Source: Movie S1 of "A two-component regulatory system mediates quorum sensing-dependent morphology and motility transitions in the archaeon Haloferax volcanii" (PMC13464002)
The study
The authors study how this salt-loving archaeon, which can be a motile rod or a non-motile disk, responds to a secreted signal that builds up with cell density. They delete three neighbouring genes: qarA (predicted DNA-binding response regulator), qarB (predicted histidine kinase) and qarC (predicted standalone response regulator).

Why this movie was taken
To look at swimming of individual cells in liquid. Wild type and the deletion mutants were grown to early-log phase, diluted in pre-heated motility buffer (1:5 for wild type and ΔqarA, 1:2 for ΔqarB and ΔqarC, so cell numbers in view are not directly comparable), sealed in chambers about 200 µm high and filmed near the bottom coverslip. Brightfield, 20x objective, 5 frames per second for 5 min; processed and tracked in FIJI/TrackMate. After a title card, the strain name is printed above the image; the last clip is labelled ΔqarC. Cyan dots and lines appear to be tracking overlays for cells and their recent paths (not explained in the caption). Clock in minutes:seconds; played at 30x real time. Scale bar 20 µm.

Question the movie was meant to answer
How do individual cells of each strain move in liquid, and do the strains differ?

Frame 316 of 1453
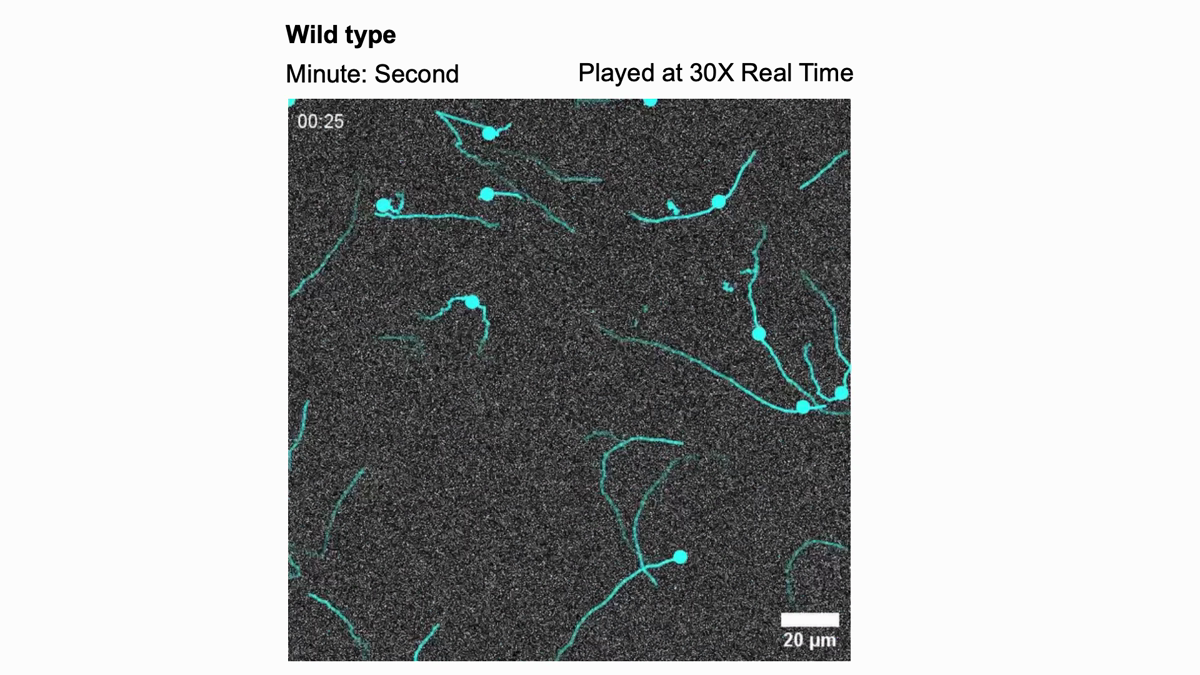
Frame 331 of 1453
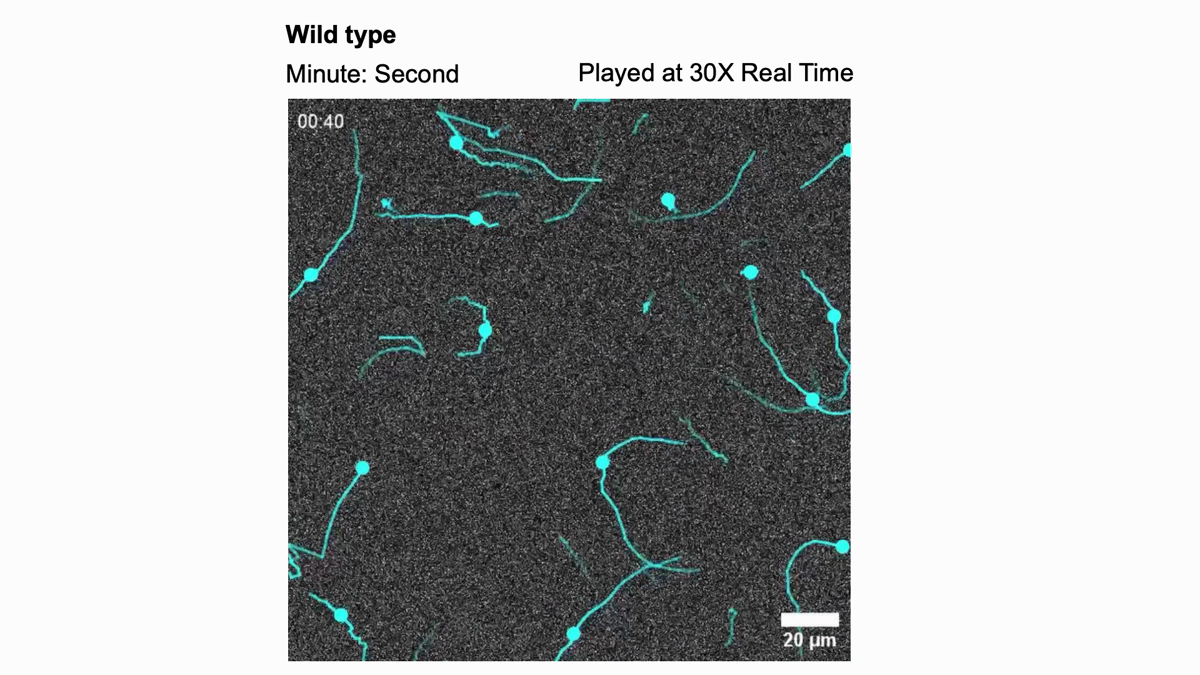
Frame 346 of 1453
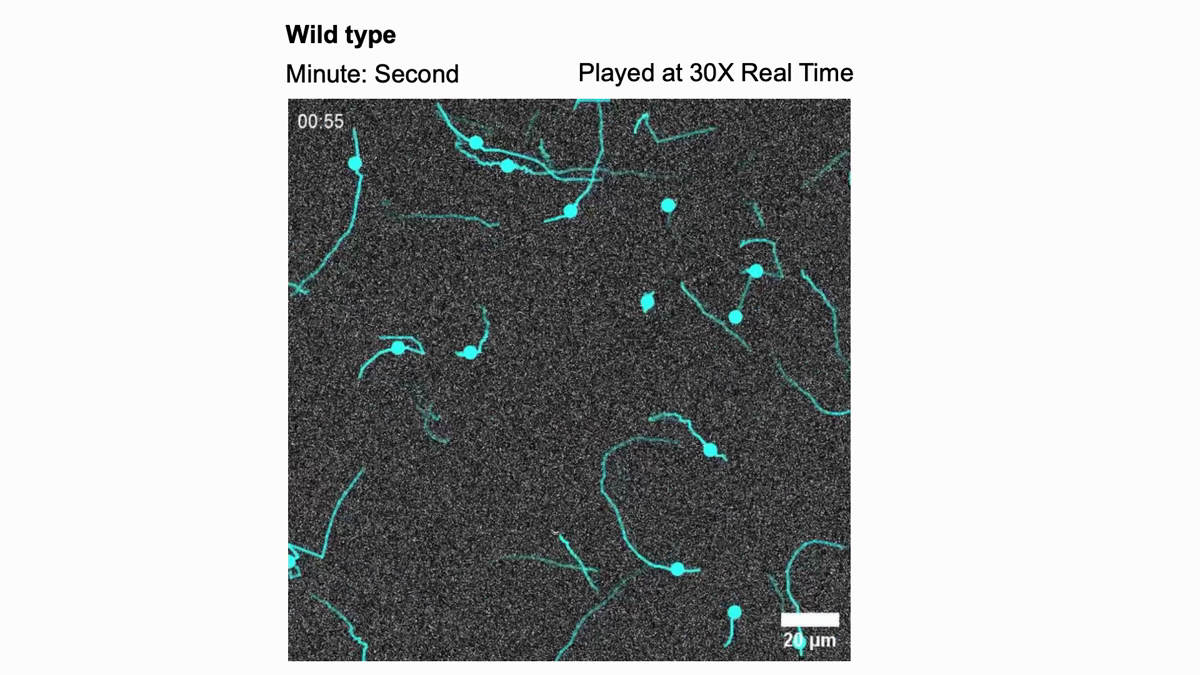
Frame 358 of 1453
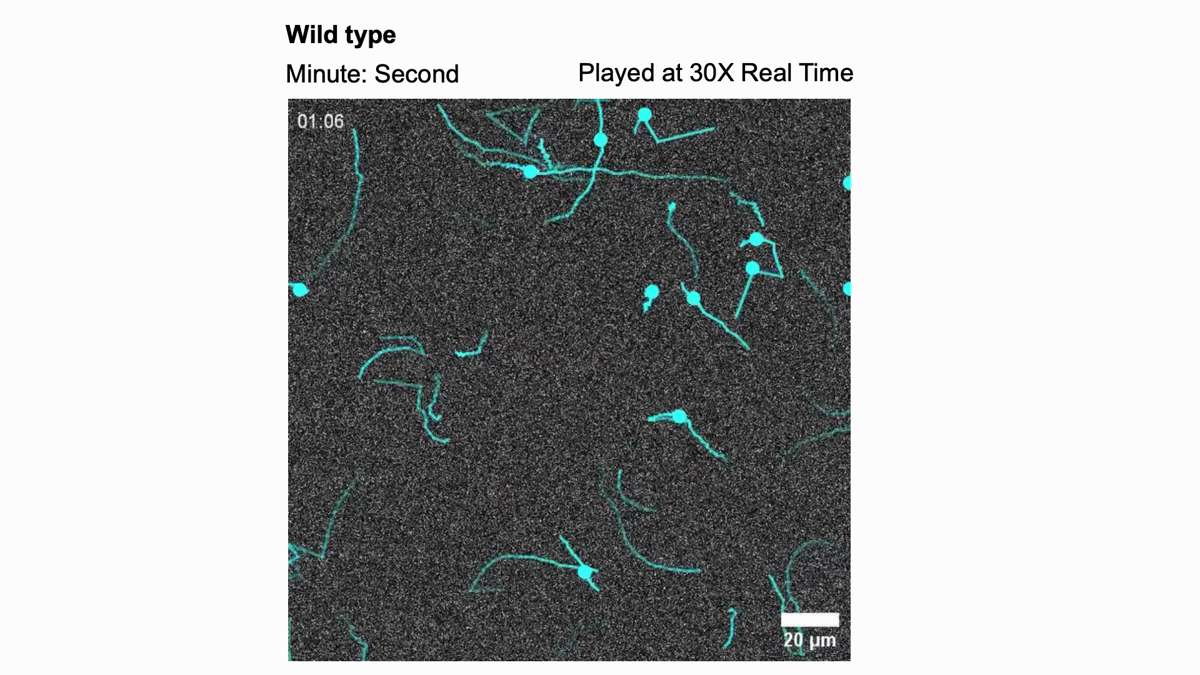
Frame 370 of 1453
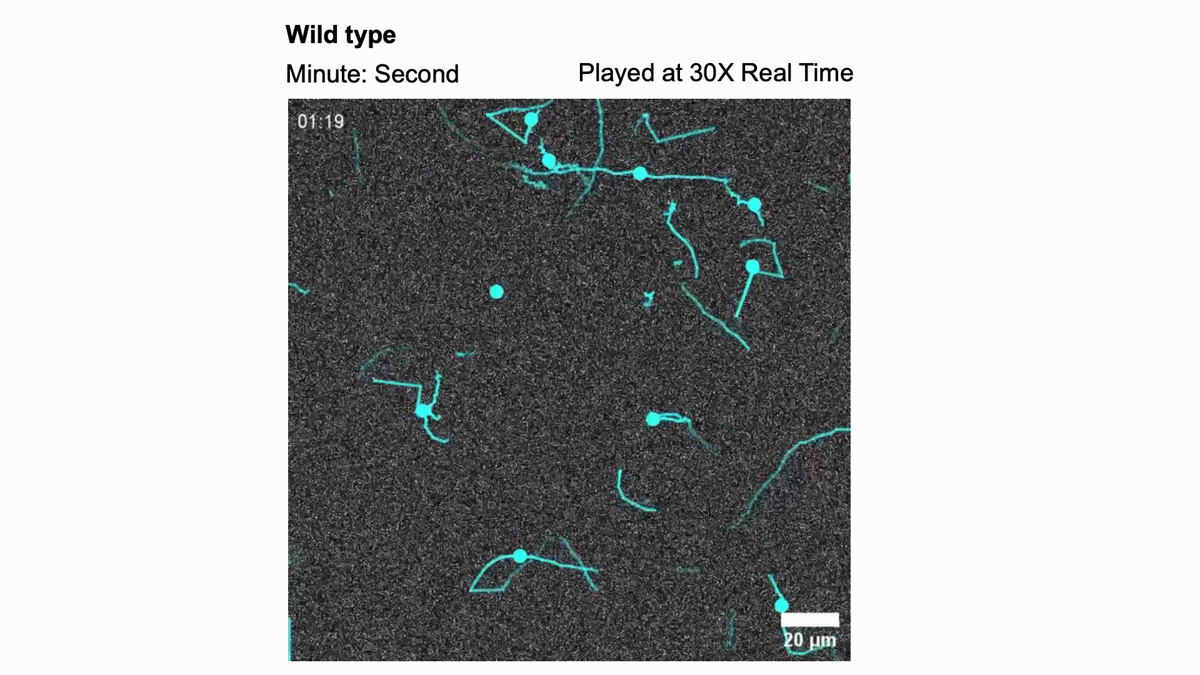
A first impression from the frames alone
Vigorous swimmers seem to curve mostly in one sense (anticlockwise as displayed). Seen: where the travel direction is clear from successive markers, most strong curved runs turn anticlockwise on the display. In wild type these are the first lower-central cell, the later lower-central cell, a right-edge arc and the large-arc swimmer. In ΔqarA they are the tight loop, the cell descending from the upper arc, and the climber that rounds the top. Clockwise runs exist but look fewer: the ΔqarA cell leaving the loop, the ΔqarA cell that starts near the centre at 00:00 and arcs to the right, and a slow wild-type cell left of centre. Established: a body counter-rotating against its filaments near a solid wall makes flagellated swimmers circle in one sense. Inference: the bias could report a preferred archaellar rotation sense or filament handedness near the glass, with the clockwise minority being cells running in the other motor direction. The notes read bends as random reorientation or as single events, and did not treat them as a population bias. The sample is small and was picked by eye.

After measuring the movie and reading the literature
Fast wild-type archaea veer mostly one way
In one wild-type clip, 13 of the 14 fast swimming paths that turned clearly went anticlockwise on screen, but the ΔqarA mutant did not repeat this (2 of 5), so no general rule is established and the cause is untested.

A cell driven by a rotating helix beside a wall swims in arcs of one sense; in bacteria that sense reveals motor direction. The first reader thought Haloferax volcanii does the same, pooling wild type with ΔqarA.

What is missing comes first. The tests that would show a wall effect (top coverslip, mid-depth, a second field, an image-flip check) cannot be run on this file. The one replicate inside it, ΔqarA, came out against the pooled claim: 9 paths anticlockwise, 14 clockwise; fast paths 4 and 7; and slow ones lean clockwise. The two large anticlockwise ΔqarA arcs the reader named are real but are offset by others.

I rebuilt tracks from moving markers, because the overlay also draws the path ahead of the cell, so still lines do not tell direction. In wild type the impression holds: of 37 paths 27 turned anticlockwise; of 25 fast paths 19 did; of the 14 fast paths turning more than 30°, 13 did. Curvature was about 1 degree per µm, turning radius about 40 µm. It survives removal of the largest path and use of markers alone. It weakens with heavy smoothing (18 versus 8, p=0.076), is not significant if sharp corners are kept, and lies mostly in the earlier half of the clip (fast 10:0, then 3:1). Twelve slow paths are too few to say they lack it. Unbiased synthetic paths give no bias, ΔqarC gives 6 versus 7 but over short paths, and wild type shows no swirl.

So the wild-type bias is seen, in one clip; its cause is untested. Wall-induced circling (about 40%) and chance in one field (about 45%) are near equal: the bias was spotted in the clip used to test it, paths may be repeat visits of one cell, and my speed cut was post hoc. Image flip and cell polarity are unknown, so motor direction and filament handedness cannot be read.

The source paper reports speed, motile fraction and unsigned reversals, not turning sense; Fig 4a has too few tracks and an unstated y convention. The nearest paper found essentially no extra curvature of archaeal tracks near walls; another shows a small left-handed helix in bulk. A key H. volcanii rotation paper was unavailable. Signed curvature over the authors' >2,000 tracks per strain would settle it.

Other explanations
1. Chance/sampling in one field plus selection (about 45%). For: one wild-type clip, 25 fast paths that may include repeat visits; bias mostly early (fast 10:0, then 3:1); ΔqarA does not repeat it; the speed cut was mine, chosen after seeing the tracks; uncut paths are not significant. Against: fast sign-flip p=0.002, stable to dropping the largest path and to markers only.
2. Chiral swimming not caused by the wall, e.g. bent cells or parts of a helical path (about 10%). For: a Haloferax isolate shows a left-handed helical track in bulk. Against: that helix is small in amplitude, these arcs have radii of about 40 µm; depth is not recorded.
3. Tracker or overlay artefact (about 4%). For: straight links and corners occur. Against: corners were cut, markers alone agree, unbiased synthetic paths give none.
4. Circulating flow (about 1%). Against: no azimuthal drift in wild type, ΔqarB or ΔqarC. ΔqarA gives 0.35 ± 0.18 µm/s, p=0.06, from few swimmers; its slow steps show only 0.06 µm/s.
Separate question, not a rival: a ΔqarA effect on turning sense. Fisher p=0.005 (over 30°), 0.037 (fast over 30°), 0.056 (fast, all signs). Several comparisons, one clip each, tracks not known to be independent: not claimed.

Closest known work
NEAREST: PMC12423643 (opened): 3D tracks of Haloarcula and Haloferax isolates near surfaces. Same: wall effect on haloarchaeal path curvature. Differs: unsigned curvature, essentially no wall effect in archaea. What is left as new: a signed on-screen bias in H. volcanii wild type, one clip only.
PMC7478972 (opened): same genera in 3D bulk; one Haloferax track drawn as a left-handed helix, small amplitude, attributed to archaellum rotation. Differs: bulk, no circling sense at a wall.
PMC7834020 (opened): H. pylori circle clockwise near glass as pushers, anticlockwise as pullers. Same logic, a bacterium.
PMC4438609 (opened): E. coli clockwise at no-slip walls, anticlockwise with slip; simulation.
PMC6509185 (opened): H. volcanii switching angles; no circling sense in the passages returned.
PMC6534597 (opened): H. salinarum archaella rotate both ways; immobilised cells.
PMC11239922 (opened): Hbt. salinarum paths almost linear; no signed curvature in the passages returned.
PMC13286277 (opened): no trajectory chirality in the passages returned.
PMC7604481 (motile ghosts of H. volcanii): not in the open collection, so not tested.

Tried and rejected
First turn measure with sharp corners kept let tracker links dominate (one track at +605°) and was not significant; corners were cut in a check. Swirl in the fluid tested and rejected for wild type. First synthetic test was wrong (degrees used as radians), redone in a check. Fig 4a as a replicate rejected: axis convention unknown. A wild type versus ΔqarA difference not claimed. Handedness or motor direction from the sign rejected: image flip and cell polarity unknown. A claim that slow cells lack the bias rejected: 12 paths, wide interval.

